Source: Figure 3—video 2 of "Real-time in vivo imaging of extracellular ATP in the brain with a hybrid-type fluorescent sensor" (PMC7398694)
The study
The authors build a fluorescent sensor for ATP outside cells, called ATPOS (an ATP-binding bacterial protein carrying the dye Cy3), and test it in vitro, on cultured neurons and in the cerebral cortex of living mice.

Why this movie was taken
It belongs to the test of the sensor in the brain, where solutions are puffed into the cortex. Here the solution is vehicle, without ATP; a companion movie uses 10 mM ATP. Anaesthetised male C57BL/6 mice, 1–2 months old, had sensor complex injected into layer 2/3 through a craniotomy. The complex binds neuronal surfaces and carries Alexa488 as a reference dye. Wide-field view; colour shows the Cy3/Alexa488 ratio relative to baseline (R/R0), meant to report extracellular ATP; no colour key is in the frames. Solutions were pressure-injected through a glass micropipette (10 µm tip, 300 µm deep); its position is not marked. The printed clock is relative to injection start, from -24 s to 154 s. Scale bar 250 µm.

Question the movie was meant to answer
Does the sensor ratio change when vehicle is injected into the cortex, and if so where and when?

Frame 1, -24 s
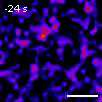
Layer 2/3 cortex packs neurons, astrocytes, microglia and capillaries around a narrow extracellular space, and ATPOS sits on the neuronal surfaces facing that space. In healthy tissue, ATP is millimolar inside cells but kept very low outside, because ectonucleotidases break it down. From other work, ATP gets out through vesicles, channels such as pannexins and connexin hemichannels, or torn membranes, and then acts on P2 receptors of neurons and glia. When ATPOS binds ATP, its Cy3 brightens against the Alexa488 reference, so the ratio should rise. The vehicle puff asks whether pressure, stretch or fluid displacement alone can release ATP or disturb the sensor, without any ATP being supplied.

At 24 s before injection, the cortex appears to be at rest: most of the field, roughly 800 µm across, sits at the low end of the ratio scale, with scattered patches and strands tens of micrometres wide. The highest, in the upper part of the field, is small and belongs to an irregular cluster, and no broad zone of elevated ratio surrounds it. None of this can be a response to the vehicle. The patches are probably ratio noise or uneven blood absorption and sensor loading, though small spontaneous ATP release cannot be excluded from one frame.

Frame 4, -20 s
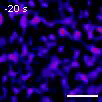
The resting cortex shows no sustained ATP release in this interval: extracellular ATP appears to stay near its baseline, with injection still 20 s away. The highest cluster from 24 s before injection is gone two seconds later without spreading into neighbouring tissue, while a separate strand of raised ratio appears elsewhere and has itself faded by -20 s. The patches change position at each 2 s step, and no front links them.

ATP released by cells across tens of micrometres would probably leave a trace lasting more than one frame, because it must diffuse through the winding extracellular space or be hydrolysed by ectonucleotidases, and then leave the sensor. Noise in the ratio therefore fits better, perhaps with small contributions from pulsation or blood flow. My earlier suggestion of uneven sensor loading now looks weak, since fixed loading would not move and R/R0 largely divides it out. A vehicle response would have to outlast and outgrow this flicker.

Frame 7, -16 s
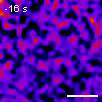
The resting cortex now shows a shared rise in the ATPOS ratio, 16 s before any vehicle is injected, so the puff cannot have caused it. The increase comes almost entirely in one 2 s step: at -18 s the tissue is no higher than it was at -22 s, and at -16 s the ratio is raised nearly field-wide. It reaches tissue hundreds of micrometres apart without a visible front, although one corner reads highest and scattered low gaps remain.

ATP from a single source could not plausibly diffuse through the extracellular space across this field in 2 s. A true ATP rise would need near-simultaneous release by many cells. A change in the optics seems likelier. In wide-field imaging, blood is known to act as a time-varying absorber as its volume and oxygenation change (PMC12119086), and it need not affect the two dyes equally. Slight tissue movement or unstable illumination would fit so abrupt a step at least as well.

My earlier picture of only local flicker was too narrow: the baseline also moves across the whole field. A vehicle response must therefore stand out as localised or sustained beyond such shifts.

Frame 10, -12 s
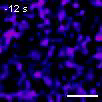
The cortex returns to its low baseline, so the shared rise in the ATPOS ratio was a passing fluctuation, all of it before any vehicle is injected. Most of the drop comes in the first 2 s, with a smaller one by -12 s. It falls across the field together, without shrinking toward a source. A compact high spot at -14 s is gone by -12 s; a small patch at one edge lasts through both frames without spreading.

Rapid decay alone does not rule out ATP, because ectonucleotidases could probably clear a small amount quickly. But both release and clearance would have to be nearly synchronous across hundreds of micrometres, and within a step or two. Brief tissue movement, a lamp fluctuation, or blood volume or oxygenation changing with vessel tone seems likelier. Vasomotion runs near one cycle per 10 s in anaesthetised rat cortex (PMC12715225), but one spike a single frame wide cannot establish a rhythm and is abrupt for a vessel. The reversal rules out steady illumination drift as its cause.

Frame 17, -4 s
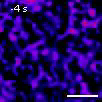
The resting cortex still shows no organised release of ATP in the last seconds before the puff. The ATPOS ratio lifts slightly and patchily at -10 s, sinks back to its low at -8 s, and lifts slightly again by -6 to -4 s; compact high spots at -10 and -6 s are mostly gone one step later. Most strands rearrange between frames. A few small spots toward one corner and at the opposite edge appear in roughly the same place at -6 and -4 s, but none widens into surrounding tissue.

Brief local ATP release could account for such spots, but two frames are too few to tell it from chance overlap in a noisy ratio. These lifts are also much weaker than the shared rise at -16 s. They give little support to a roughly 10 s vasomotion cycle, though irregular changes in blood volume or tissue movement remain possible.

Compact spots lasting a couple of seconds are therefore part of the pre-injection baseline, and a vehicle response would have to last longer or spread.

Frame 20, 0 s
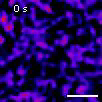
The cortex reaches the start of the vehicle puff with no organised ATP signal. Across the last two 2 s steps the ATPOS ratio stays low and keeps rearranging: a compact high spot at -2 s is gone by 0 s, when new ones stand near one edge. These are slightly higher than their surroundings but no larger than earlier flicker, and no raised zone surrounds them.

The corner spots I flagged as recurring at -6 and -4 s have changed shape by -2 s and are gone by 0 s, so they offer little support for continuing local ATP release.

The 0 s frame marks injection onset, so it can show at most the first moment of pressure. Stretch-evoked release through channels or torn membranes, if it happens, would probably need longer to build a measurable extracellular pool. Because the pipette tip is unmarked, the new edge spots cannot be tied to it; they count as a response only if they persist or expand.

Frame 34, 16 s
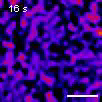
The cortex shows no focal ATP release in the first seconds of the vehicle puff. The ATPOS ratio stays at its pre-injection level through 12 s; the edge spots present at onset last in altered form to 2 s, then disperse without expanding, so they fail the test I set for a response. When ATP itself is injected in the companion movie, a central zone is already rising by 4 s and reaches half its peak by 10 s. The same zone of this field does not stand above its surroundings, although the tip may not sit in the same place.

The ratio lifts across much of the field from 14 s and remains raised but patchy at 16 s. The rise appears in widely separated tissue without a front. Its brightest spots mostly shift between frames, although one lateral edge site stays raised from 14 to 16 s.

Cells torn or stretched at the pipette tip would probably release ATP early and locally, with diffusion spreading it outward. This late, scattered lift instead resembles the shared rise before injection, so a change in blood volume or oxygenation, tissue movement or illumination seems likelier. A delayed glial or vascular reaction to the puff remains possible; whether the lift lasts should help separate these.

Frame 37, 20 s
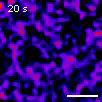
The cortex peaks and then loses its shared rise in the ATPOS ratio. The lift strengthens over nearly the whole field at 18 s, to about the height of the rise before injection, then drops within 2 s to a lower, patchy state at 20 s. It has therefore lasted only about 6 s, with no front or shrinking centre, which argues against a pool of ATP spreading from cells injured at the pipette tip. The drop in widely separated tissue at once resembles the pre-injection fluctuation, so blood volume or oxygenation, or slight tissue movement, remains the likelier cause. A brief lamp change could also produce it.

One site at a lateral edge is the exception: it is high at 16 s, stronger and wider at 18 s, and still present as a thin remnant at 20 s. Local ATP release there is possible, but it rises and falls with the whole field and does not invade neighbouring tissue. Optical behaviour peculiar to that spot, such as weaker sensor loading or a vessel beneath it, probably explains it better.

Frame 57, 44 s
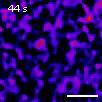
The cortex has built no lasting pool of extracellular ATP by 44 s after the vehicle puff began. The ATPOS ratio rebounds at 22 s and peaks over most of the field at 26 s, slightly above the pre-injection rise. It drops sharply by 28 s, falls nearly everywhere to a low at 32 s, partly recovers by 36 to 40 s and is lower and patchy again at 42 to 44 s. My reading of the drop at 20 s as the end of the lift was premature, because the ratio keeps swinging.

These swings spread from no source, and no persistent low zone suggests that the fluid displaced sensor or diluted ATP. The edge site I singled out does not persist as a distinct focus. Compact spots appear near one upper corner from 34 to 44 s. They shift tens of micrometres without spreading, so continuing release there is doubtful, but on average that corner now stands slightly above the surrounding tissue.

The cluster of lifts from 14 to 30 s lasts longer than the single spike before injection, so a slow vascular reaction to the puff cannot be excluded. The full return at 32 s argues against accumulating ATP.

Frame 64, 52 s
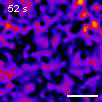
The cortex enters another shared upswing in the ATPOS ratio, about 50 s after the vehicle puff began. The tissue stays low and patchy through 48 s, lifts by 50 s, and is raised across most of the field by 52 s. Widely separated regions rise within a few seconds and no front links them, so this again resembles the swing before injection, and blood volume or oxygenation, tissue movement or unstable illumination remain likelier causes than vehicle-evoked ATP.

The upper corner deserves more weight than I gave it at 44 s: high spots recur there in every frame, and by 52 s several stand together over roughly 200 µm. Individual spots still move or vanish between frames, but many of them fall along one oblique strip, and no continuous zone widens from it. A strip that recurs in place suggests an anatomical structure, probably a vessel, whose absorption or slight displacement changes the ratio along its course. Weak sensor loading could add noise there. Repeated brief ATP release by cells along the strip is possible. Persistence after the shared lift falls would show that the cause is local, though not whether it is ATP.

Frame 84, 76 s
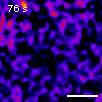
The cortex still builds no sustained extracellular ATP pool more than a minute after the vehicle puff began. The shared lift in the ATPOS ratio eases slowly to a shallow trough at 64 s, climbs over most of the field to a peak at 70 s, then falls widely by 76 s. Repeated rise and fall without an expanding source fits shifting blood volume or oxygenation, tissue movement or unstable illumination better than ATP leaking from injured cells, although the uneven spacing still does not establish vasomotion.

The oblique strip near the upper corner weakens around 60 to 64 s, but spots return along it from 66 to 70 s, and over this whole interval it stays higher than neighbouring tissue. It partly passes the persistence test, then, without widening, as expected of a fixed structure such as a vessel and not of a diffusing pool. From 70 to 74 s a second, roughly horizontal band of raised ratio crosses the upper tissue toward the opposite corner, where spots stay relatively high to 76 s. A low patch near the centre at 76 s is no deeper than low patches elsewhere and gives no evidence of sensor washout.

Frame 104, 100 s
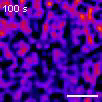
The cortex still accumulates no lasting ATP after the puff. The ATPOS ratio is low at 78 to 80 s, jumps over most of the field at 82 s, subsides unevenly to another low at 92 s, then climbs by 96 s, dips at 98 s and rises steeply at 100 s. Distant regions change together and without a front. Injured cells at the pipette tip would hardly produce this after such a delay, so blood volume or oxygenation, tissue movement or unstable illumination remain likelier. A late glial release across the field cannot be strictly excluded.

The raised edge at 76 s has largely faded by 80 s, arguing against continuing release there. The oblique strip in the upper corner carries high spots at 78, 82 and 90 s and stands out even at the 92 s low, so its elevation no longer depends on the shared lifts. At 100 s the upper tissue is highest. In another movie of this study, with apyrase present to break down ATP, thin branching lines likewise stay raised after the tissue between them has fallen. A vessel therefore probably explains the strip better than ATP or random noise.

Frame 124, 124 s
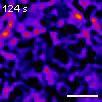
The cortex completes another shared swing without accumulating ATP, now two minutes after the puff. The ATPOS ratio stays raised at 102 to 104 s, peaks over nearly the whole field at 106 to 108 s, then drops steeply by 110 s, furthest in one lower quarter. It settles at an intermediate level, with smaller lifts at 118 and 122 s, and is lower at 124 s. This loss within about 2 s, in distant tissue and without a shrinking centre, again fits changing blood volume or oxygenation, tissue movement or unstable illumination better than ATP diffusing from injured cells.

The upper tissue keeps the highest values throughout, because the oblique strip and the band crossing the field are now clearly raised. At 118 s the strip carries the highest local values so far. Single spots come and go along these lines, as noise would make them, but the lines stay in place: the main strip is about 290 µm long, with side branches, and looks like a vessel. A slow change in its diameter or position relative to the pre-injection reference would make it stand out progressively. Weak ATP release along it cannot be excluded, but no part grows into a spreading zone.

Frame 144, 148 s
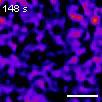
The cortex passes through one more shared swing in the ATPOS ratio and still accumulates no ATP, nearly two and a half minutes after the puff. The tissue is lower at 126 s, stays patchy through 134 s, jumps over nearly the whole field in one 2 s step at 136 s, loses most of that by 138 s and then eases slowly to 148 s. The swing has no front or shrinking centre. Its abrupt, single-frame peak matches the one before injection, so it does not depend on the vehicle. Movement or unstable illumination suits so brief a spike best; blood volume or oxygenation could still shape the slower decline.

The upper tissue again holds the highest spots, and they sit on the fixed lines I described earlier. Two positions on the oblique strip, roughly 140 µm apart, stay raised in every frame from 136 to 148 s and so outlast the shared lift. Random noise would not do that. A vessel, seen through changed absorption or slight displacement, probably fixes the position. ATP released along it remains possible, but the strip neither widens nor follows the puff in time.

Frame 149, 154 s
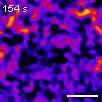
The cortex enters another shared upswing as the recording ends, with no focal ATP response time-locked to the vehicle puff. The ATPOS ratio is low at 148 to 150 s, then rises over most of the field by 152 s and is slightly higher at 154 s, mainly toward both upper corners and the lateral edges. A patchy central band stays low throughout. Distant regions rise together, so blood volume or oxygenation, movement or illumination again fit better than ATP from injured cells, though this lift's decay goes unseen.

The spots on the oblique strip now join into continuous strands along the same line, and a matching strand and spots light up along the band toward the opposite corner. These look like branches of one fixed structure, probably a vessel, which has come to stand out gradually since the first minute. Its slow growth and fixed outline fit changing vessel diameter or slow tissue drift better than released ATP, but the ratio alone cannot prove this.

Over the whole movie, pressure and fluid alone evoke no visible focal or spreading ATP signal. Weak release hidden within these swings, or along the vessel-like lines, remains possible.

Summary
In layer 2/3 cortex, cells keep ATP high inside, while ectonucleotidases are known to keep it very low in the narrow space outside. ATPOS on neuronal surfaces should report release from injured, stretched or signalling cells as a rise in its Cy3/Alexa488 ratio.

Before the vehicle puff, the tissue showed small shifting spots and one nearly field-wide spike at -16 s, gone by -12 s. From 0 to 12 s after onset the ratio stayed at its pre-injection level, with no focus growing in the tissue. Shared swings then recurred, with highs near 18, 26, 52, 70, 82, 106 and 136 s, lows between them (20, 32, 64, 78, 92, 126, 148 s), and another rise under way at 154 s. All four quarters of the field rose and fell together within one 2 s frame, without a front. ATP diffusing from one injured site would not do this. Blood volume or oxygenation, tissue movement or unstable illumination probably drove the swings, but the movie does not identify which. Meanwhile a fixed, branching line across the upper tissue slowly came to stand above its surroundings.

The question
The ratio does change after the vehicle puff, but not as a focal response. Frames to 12 s stay at baseline; the lifts from 14 s on are field-wide, and similar in kind to the spike at -16 s. In the companion movie, injected ATP raises a central zone by 4 s, which reaches half its peak by 10 s, spans roughly 350 µm by 18 to 26 s and fades over about a minute. The same zone here never separates from its surroundings.

The movie therefore argues against a large ATP response to pressure or fluid alone. It cannot exclude weak release hidden in the swings, because the baseline lasts only 24 s, the pipette tip is unmarked, there is no colour key and this is one recording.

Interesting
First, the tissue shows irregular shared swings, with highs roughly 8 to 34 s apart. The peaks at -16 and 136 s are essentially one frame wide, abrupt for vessel tone and more like movement or illumination; slower components could be vascular. I am fairly sure of the swings, unsure of the cause. Viewing each dye separately, imaging haemoglobin absorption and using an ATP-insensitive sensor with a longer baseline would separate these.

Second, the recurring high spots in the upper tissue lie on fixed lines: an oblique strip about 290 µm long near one upper corner, with branches and a band running toward the other. Their contrast is absent before injection, as it must be where that period sets R0, and grows from the first minute to the end. A vessel changing diameter or drifting is my leading explanation, with moderate confidence. Similar lines stay raised in this study's apyrase movie, where released ATP should be broken down. ATP release along a vessel is a low-confidence alternative. Mapping vessels and raw dye intensity, then repeating this puff with apyrase, would test it.

Third, the displayed level away from those lines also drifts upward unevenly, to about one and a half times its pre-injection value after 100 s. The ATP companion ends similarly raised outside its focus, so the drift is not peculiar to vehicle. Unequal dye bleaching or sensor internalisation could cause it; delayed glial release is less likely. Uninjected animals and blockers of ATP-release channels could decide.

